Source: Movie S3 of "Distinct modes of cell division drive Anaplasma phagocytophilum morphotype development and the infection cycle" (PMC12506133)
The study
The authors infect cultured cells synchronously with A. phagocytophilum, a bacterium that lives inside a vacuole in its host cell, and follow its development and division. Two forms were already known: a replicative, non-infectious reticulate cell (about 1-2 µm) and an infectious, non-replicative dense-cored form (about 0.5 µm).

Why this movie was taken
It is one of four live-cell movies made to follow individual bacterial vacuoles over time rather than averaging whole cultures. The host cells are RF/6A rhesus macaque choroidal endothelial cells, infected with strain NCH-1; no drug treatment is stated. Imaging is transmitted-light phase with a 40X objective at 37°C and 5% CO2; there is no fluorescent marker. Single grey panel, 200 by 200 pixels. The supplement states one image every 5 min from 16 to 35 h post-infection, but the 192 frames would cover only about 16 h at that interval, so the exact start and end are unsure. No clock or scale bar is visible in the first and last frames.

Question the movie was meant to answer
How do individual vacuoles and the bacteria in them change over this period, and when?

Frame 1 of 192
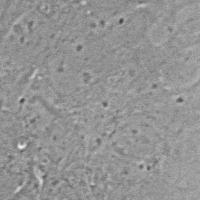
The system is a nest of compartments: thin, spread endothelial cells, and inside some of them *Anaplasma* growing within membrane-bound vacuoles. From other work, the infectious dense-cored form enters by endocytosis, and its vacuole avoids fusing with lysosomes and draws cholesterol and other lipids from host trafficking. Inside it the bacterium converts to the reticulate form and divides by binary fission, building a packed cluster (morula). Later, some progeny convert back to the dense-cored form, which can infect new cells. Because infection was synchronised, following single vacuoles can show when growth and division occur, and whether vacuoles keep the same schedule. Phase contrast reports optical density only, so it cannot by itself prove which form a bacterium has taken.

At the start, the host layer looks flat and intact, with granular cytoplasm, faint rounded outlines that are probably nuclei, and bright streaks that are probably cell edges or thin processes. No large, bacteria-filled vacuole is obvious, which fits an early stage of expansion. Small dense bodies lie scattered, singly or in pairs; some may be bacteria or young vacuoles, but nucleoli, lipid droplets and lysosomes could look alike. The refractile crescent near one edge is equally uncertain. Sustained growth in one place would help single out the true inclusions.

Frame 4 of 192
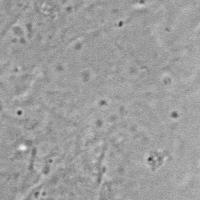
The host endothelial cells are rearranging their cytoplasm, while bacterial growth is not yet detectable. Across three intervals, about 15 min at the stated rate, some dense bodies stay nearly fixed, whereas one on the far side of the field moves steadily a short way and another nearby takes a different course. Such unequal movement argues against simple stage drift. It probably reflects microtubule-based transport or cytoplasm carried along by the moving cell, and it could involve lysosomes or lipid droplets as easily as young vacuoles. Host edges also sharpen, fade and shift, consistent with lamellae adjusting.

A granular patch that was diffuse earlier now appears as a compact cluster with one very dense body. It could be a bacteria-filled vacuole, but a cluster of host vesicles is equally plausible. Focus changed in the same step, also turning the refractile crescent into a filled spot, so neither change counts as growth. Reported *Anaplasma* doubling times are hours, so little replication is expected here.

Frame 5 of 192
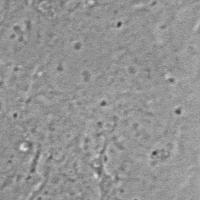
The host cells keep remodelling, and part of one cell may be carrying its contents along with it. The granular cluster, the dense body beyond it and a paired body farther away all shift a short distance in roughly the same outward direction. A small dense body on the opposite side moves the other way, while several central bodies stay put. The shared movement favours flow or spreading of host cytoplasm over independent transport of each body, although a single interval cannot settle it.

The cluster travels with its dense body and stays recognisable, which weakly supports a real assembly, either a bacterial vacuole or grouped host vesicles. It looks looser and fainter, but this gives no evidence of division or bacterial loss.

Around the long thin edges, the cytoplasm becomes more textured and bright spots appear along one process. These could be small ruffles or fluid-filled vesicles. The refractile spot is again partly crescent-shaped, so its changing form still says little about growth.

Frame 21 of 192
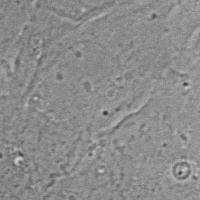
The host endothelial cells are reshaping their borders over about 80 min at the stated rate. A tapered process stands out at the lower edge, persists for several images, then flattens or retracts. Meanwhile a sharp ridge lengthens beside the central dense body, and another border becomes defined across the top. These are probably overlapping lamellae, driven by actin and changing adhesion as cells crawl over one another.

Three soft, dense bodies in the smooth central area keep nearly the same spacing while shifting together. They are therefore probably nucleoli in one nucleus, which removes them as likely bacteria. Off to one side of them lies a separate group of small pale rings, faintly visible on and off in earlier images, and the largest is now a clear circle. These may be young bacterial vacuoles, though host vesicles would look alike.

The earlier granular cluster is probably one lasting compartment. It already looked round and packed with several dense bodies about 45 min into the movie and again 10 min ago, and it now shows a sharp rim with one dense body standing out. Focus explains the changing look better than rounding or replication. No division is resolved.

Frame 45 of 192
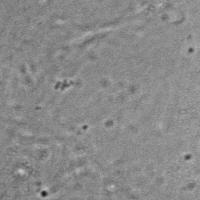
Host cells are carrying organelles inward over about 2 h, and the best candidate bacterial vacuoles are among them. The group of pale rings draws about a third closer to the nearest nucleolus, while the three nucleoli keep their triangle, so rings and nucleoli are separate structures. The largest ring fills in to a smooth disc and widens slightly, as a vacuole gaining bacterial mass might, although focus also changes rims.

A small clump of dense bodies becomes distinct beside the central nucleus and shifts as one unit. This suggests a shared vacuole, possibly a morula, although clustered lysosomes or lipid droplets would look similar. Only one or two bodies were visible nearby about 20 min before, too quickly for *Anaplasma* replication, so gathering or a focus change is likelier. A separate dense body also travels inward, then slows, as dynein-driven transport toward the nucleus might do.

The round compartment loses its sharp rim within one interval but stays round, with several dense bodies inside, for at least 20 min before fading near the field edge. Focus explains that better than breakup, and its loss does not show bacterial release. The central cell ridge flattens, and no bacterial division is resolved.

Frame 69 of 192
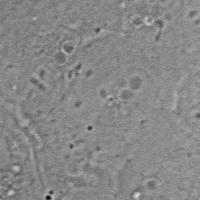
Several rounded bodies are enlarging inside the host cells, and these are now the best candidates for growing *Anaplasma* vacuoles. Over about 2 h, three discs beside the nucleus become smooth with clearer rims, and the largest widens by about a fifth. A pair of smooth bodies emerges near the upper cell border, and another comes into view far from the nucleus. The nearby nucleoli keep their triangle and stay smaller, so the discs are not nucleoli, although focus may sharpen the rims.

The lowest of the three central discs turns grainy within two intervals, about 10 min, and stays so while its neighbours remain smooth. At the end, the rimmed body of the upper pair also becomes mottled. I suspect bacterial mass built up in each smooth body and then separated abruptly into many small bacteria, faster than successive rounds of binary fission would allow. Loosening of bacteria already packed together, or breakup of a host vesicle, remains possible. Neighbours in one cell therefore seem not to change in step.

The dense clump near the host border loosened into separate bodies without clear growth, weakening the case for a morula.

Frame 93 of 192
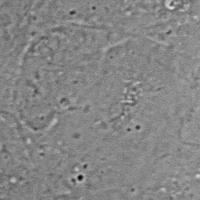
Smooth vacuoles are now turning granular one after another, which strengthens the idea that bacterial mass builds up first and then separates abruptly. The rimmed body of the upper pair leads, and its smooth neighbour follows about 20 min later. At that time the middle central disc becomes grainy between two images. The largest disc becomes mottled and loses its outline over the next 30 min, and a smooth body far from the nucleus turns into coarse grains within 10 min and then loosens. Successive binary fissions would take hours, so near-simultaneous division of one large bacterial mass, or loosening of packed bacteria, fits better.

As the largest disc changes, a dozen or more small dense bodies surround it in one image and most fade within one or two intervals. The disc's round outline is still visible just after, so they do not prove rupture; escaped bacteria, lysosomes or lipid droplets brought into focus could all look like this. The central remnant stays as a loose, elongated cluster. The upper pair is reduced to one granular body, with dense bodies strung toward the cell border, and is then lost.

Host borders re-form into curved ridges, probably crawling lamellae, with no obvious lysis of the host cell.

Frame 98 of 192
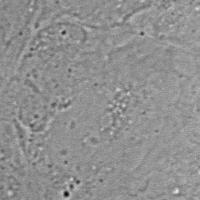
The central cell is crawling toward its neighbour while its bacterial cluster, if that is what it is, keeps loosening. Over about 25 min at the stated rate, the cluster, a triangle of three soft bodies and a very dense body below them all move a similar distance together. The neighbour's curved border moves much less, so this is probably cell movement rather than stage drift. The neighbour's border also puckers into a tapered fold, perhaps where the cells press together.

The soft bodies are probably the nucleoli, so the nucleus and the cluster are travelling within one cell.

The granular cluster broadens gradually into more distinct grains and persists, unlike the sudden breakup before it. Bacteria may be spreading within a relaxed vacuole or into cytoplasm; focus also changes the grains' contrast, so a higher count would not prove division. Two dense bodies beside the cluster separate until only one is clearly followed outward, fitting either host vesicle transport or escaped bacteria.

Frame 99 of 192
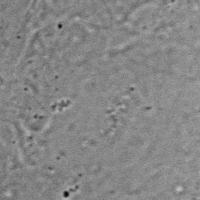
The host cell's small organelles keep moving within this single step, while its larger contents stay where they were. The very dense body at the lower border and the faint triangle of soft bodies barely shift, so the crawling noted before has paused or is too slow to show in one interval. By contrast, a dense body under the upper cell border moves outward and another farther along disappears from view. Such unequal movement fits motor-driven transport of lysosomes or lipid droplets, though escaped bacteria remain possible.

The central granular cluster keeps its place and elongated outline but shows far fewer bright grains. The host borders soften at the same time, so a focus change explains this better than bacterial loss or lysis. The clump near the neighbour's border now resolves into about half a dozen dense bodies within the same area. They were probably already there, so this is not evidence of division, but their staying together modestly revives the case for a shared vacuole.

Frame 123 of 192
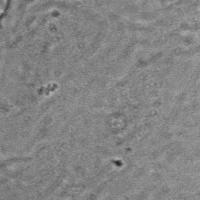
The bacterial cluster in the central cell keeps dispersing, and a round compartment takes shape beside it. Over about 2 h, the grains spread until about 40 min before the end, when they surround a faint ring. The ring then stays nearly in place and now has a clear rim around a few central grains. Some bacteria may remain in a re-rounded vacuole while others spread out, but a second inclusion or a host vesicle coming into focus fits as well. No division is resolved.

The clump of about half a dozen dense bodies shifts as one unit and keeps almost the same arrangement. It shows best when most cytoplasm is blurred, so it probably lies at another height, perhaps on the cell surface. This weakens the case I revived for a growing vacuole.

The neighbour's fold relaxes, probably as cell contact eases, and the very dense body moves inward toward the ring, perhaps by host transport.

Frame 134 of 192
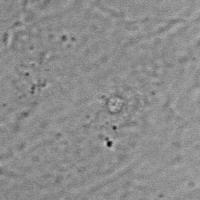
The central host cell is carrying the round compartment and nearby dense bodies together, so the compartment looks like a real, lasting vacuole. Over about 55 min at the stated rate, the vacuole, the very dense body and the smaller dense body between them shift in a similar direction. The gap between vacuole and very dense body barely changes, so cell crawling or bulk cytoplasmic flow explains this better than separate transport. A dense body in the upper part of the field moves roughly the opposite way, which argues against stage drift.

The vacuole keeps its rim as focus changes. Inside, one or two dense bodies give way to several finer grains late on, without clear enlargement. They are probably bacteria shifting within a roomy lumen, but a host multivesicular compartment could look similar, and division is not resolved.

The clump near the neighbour first changes orientation, then loosens into separate bodies. My earlier view of a nearly fixed arrangement no longer holds, and a shared vacuole seems less likely.

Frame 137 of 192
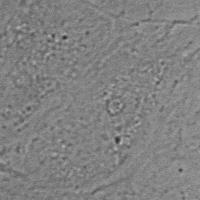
The vacuole stays put while a neighbouring body moves past it, so the two are not tied together. Over three intervals, about 15 min at the stated rate, the very dense body below the vacuole shifts sideways in steady steps while the vacuole barely moves. This weakens my earlier view that bulk flow or crawling carried them together; separate transport along microtubules is now likelier for this step. Far from the vacuole, another dense body jumps inward in one interval and then stops, the run-and-pause pattern of motor-driven lysosomes or lipid droplets, though a free bacterium could be carried the same way.

The vacuole keeps its size and rim. Its grains go from several to one or two prominent ones and back within 15 min, too quick and too reversible for division. Bacteria are probably tumbling in the lumen, with focus adding to the change. The loose clump near the neighbour vanishes as the cytoplasm sharpens, again placing it at another height.

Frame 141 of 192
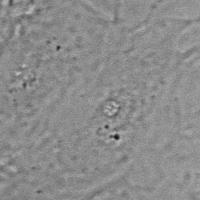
The vacuole now looks like a compartment packed with many small bodies, probably bacteria, rather than a roomy lumen holding a few. Over about 20 min at the stated rate, it drifts slightly but keeps its size and rim, while its contents go from a few central grains to a fine mosaic filling it almost edge to edge. The mosaic is most obvious when the surrounding cytoplasm blurs, so it probably lies at another height within the vacuole. I therefore withdraw the roomy-lumen reading, and focus may explain more of the earlier grain changes than tumbling. Division is not resolved.

Below the vacuole, a small dense body separates sideways from the very dense one within the last two intervals, while the latter moves less. Independent host transport of a lysosome or lipid droplet fits, as does a carried bacterium. A dense body in the upper part of the field steps inward, then wanders back and forth. The loose clump near the neighbour returns only in blurred images, so its earlier vanishing was not dispersal.

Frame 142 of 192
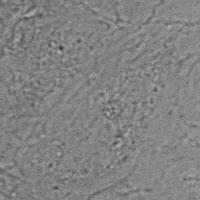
The central vacuole probably remains intact, with its contents still clustered, while a different layer of the host cells comes into focus. Within one interval, about 5 min at the stated rate, its clear rim disappears, but a compact patch of coarse grains stays in almost the same place and area. The cell borders meeting at the top and the granular host cytoplasm sharpen together, so focus explains the lost rim better than rupture, and the grains do not visibly spread. My earlier statement that the rim survives focus changes was too strong, so a vanished rim alone cannot mark bacterial release.

The very dense body below becomes a bright-and-dark group, and its small companion is no longer clear. Focus could do this too, so I cannot call it breakup. The many small bodies now visible around the vacuole are probably host mitochondria and vesicles at this height, not newly released bacteria. No bacterial division is resolved.

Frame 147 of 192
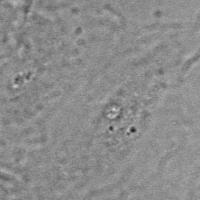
The central vacuole is intact and keeps its bacterial load, probably without bacteria being released. Its rim returns within one interval and is clear again about 25 min later around coarse grains in the same place, which confirms that focus explained the earlier loss. It has not clearly enlarged, and division is not resolved.

Just below it, the host is probably sorting small cargo along microtubules. The very dense body is whole again, so it had not broken up; in the last 10 min or so it moves away from a second dense body with its tiny companion still attached, while the vacuole hardly shifts. In the upper part of the field, a dense body appears to make two quick moves and then stop, although a nearby body blurs its identity. Lysosomes or lipid droplets would behave this way, as could carried bacteria.

The loose clump near the neighbour changes from two groups to a compact knot and then an elongated row, without clear growth. It is probably loosely held together and turning, which fits debris on the cell surface or grouped vesicles better than a firm morula.

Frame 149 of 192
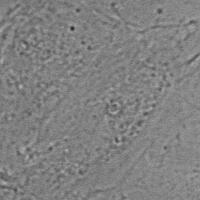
The bacterial vacuole probably stays closed around its contents, while the host cytoplasm around it becomes visible at another height. Over about 10 min at the stated rate, a ring enclosing a few grains stays in almost the same place, without enlarging. Its rim looks fainter and broken, but cell borders and cytoplasm sharpen in the same step, so focus explains this better than rupture. No division is resolved.

At this height the vacuole lies between a smooth zone, possibly the nucleus, and a band of granules along the cell's outer side. The granules are probably mitochondria, lysosomes and other vesicles crowded beside the nucleus; they appear all at once along the whole band, which argues against bacterial release.

The very dense body and its companion can no longer be told apart from these granules. In the last interval, a small body beyond the cell's outer border seems to move while the vacuole barely shifts, so it is probably cargo on its own track. The loose clump near the neighbour drops from view as before, so it has not necessarily dispersed.

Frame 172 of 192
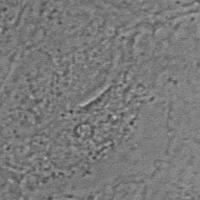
The central host cell is crawling and carrying its bacterial vacuole along with it. Over nearly 2 h at the stated rate, the vacuole shifts by about two and a half of its own diameters, mostly in one direction after a slow start, and for much of that time a very dense body with a small companion keeps roughly the same distance from it. This supports whole-cell movement here, so the separate transport I favoured earlier does not explain the longer journey. Midway, the loose clump across the neighbouring cytoplasm moves the opposite way, which argues against stage drift.

In the last 30 min or so, a sharp straight ridge forms between the vacuole and the neighbouring cytoplasm, probably a cell edge thickening or folding where the two cells press together.

The vacuole keeps its round outline and grainy interior throughout, with no measurable enlargement, so the bacteria are probably packed and retained. Its fainter rim at the end coincides with sharper cytoplasm, as before, and is not evidence of release. Division is not resolved. Another dense body stays close to the rim but shifts around it, perhaps a lysosome or lipid droplet.

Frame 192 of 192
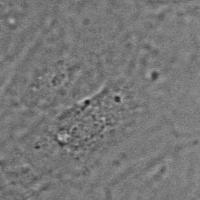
The bacterial vacuole is now probably moving within its host cell, and it keeps its contents to the end of the movie. Over about 100 min at the stated rate, it shifts steadily by about one and a half diameters alongside the ridge. The ridge barely shifts, so whole-cell crawling, which I favoured before, does not explain this step. A bright granule on the vacuole's far side moves about half as far the same way, so local cytoplasmic flow probably contributes, with microtubule transport also possible. The persistent ridge is probably a stable border or fold between the cells.

The vacuole ends with a bright, grainy interior but no enlargement. It has stayed recognisable for about 6 h, so some bacteria are probably still retained, unlike those in the smooth bodies that broke up earlier. Candidate vacuoles therefore do not follow one schedule. Its brightness, and the dense bodies now at the ridge and beyond, coincide with a focus change, so they do not show maturation or release. Division was never resolved, and phase contrast cannot identify the bacterial form.

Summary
*Anaplasma* grows inside a membrane vacuole that isolates it from host lysosomes while the endothelial cell moves the vacuole and its own organelles about. Times here are elapsed, at the stated 5 min interval. Early on, host cells reshaped their borders, one granular compartment was already present near the field edge, and small pale rings lay near the central nucleus. Up to about 6 h these rings became smooth discs, and the largest widened by roughly 40% from 1.8 h. They were distinct from the three nucleoli, which kept their triangle. Between about 4.8 and 6.6 h, at least six smooth bodies turned granular one after another, most within 10 min each. The central ones loosened into a spreading cluster, and the upper pair was lost. Bacterial mass may have accumulated and then separated quickly, though loosening of packed bacteria or changes in host structures remain possible. From about 9.5 h, a round vacuole with a granular interior took shape and persisted to the end (15.9 h) at constant size. It was probably carried by crawling and later by movement within the cell. Its rim came and went with focus, so rim loss was not evidence of release.

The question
Partly. Candidate vacuoles followed a similar course at different times: smooth bodies enlarged over hours, then became granular (frames 59–80), whereas another vacuole kept a granular interior and constant size for about 6 h (frames 117–192). If imaging began at 16 h post-infection, the granular changes fall at about 21–22.5 h and the long-lived vacuole spans about 26–32 h; the uncertain start limits these times. Other work places the end of replication and the reticulate to dense-cored transition at 24–32 h (PMC9765717). No individual division was resolved, and focus changes, especially at frame 142, complicate rims and grain counts. Without a marker, the movie cannot show when reticulate bacteria become dense-cored, or prove that every candidate contains bacteria.

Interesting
1. Smooth bodies became granular faster than successive binary fissions should allow. Companion Movie S4 shows the same: one smooth rimmed body turned granular within about 15 min, and round granular vacuoles then lasted for hours. This could mean near-simultaneous division of a large mass, or unpacking of existing bacteria. Confidence: moderate that the change is real, low for its mechanism. Test: image fluorescent bacteria with membrane and DNA dyes in three dimensions, then examine the same vacuoles by electron microscopy.

2. Around one breakup (frame 77), a dozen or more dense bodies appeared in one image and most faded within 10 min. Bacteria may have escaped a vacuole without host lysis, but the disc's outline was still visible at frame 78, and lysosomes or droplets coming into focus could look the same. Confidence: low. Test: track labelled bacteria alongside a vacuole-membrane marker, lysosome and lipid-droplet dyes, and a galectin reporter of membrane damage.

3. The late vacuole moved about one and a half diameters along a nearly still cell ridge (frames 172–192), while a nearby granule moved half as far. This suggests local flow, motor-driven positioning or both. Confidence: moderate that it moved relative to the ridge, low for the mechanism. Test: label vacuoles and microtubules, then compare movement after nocodazole or dynein inhibition.

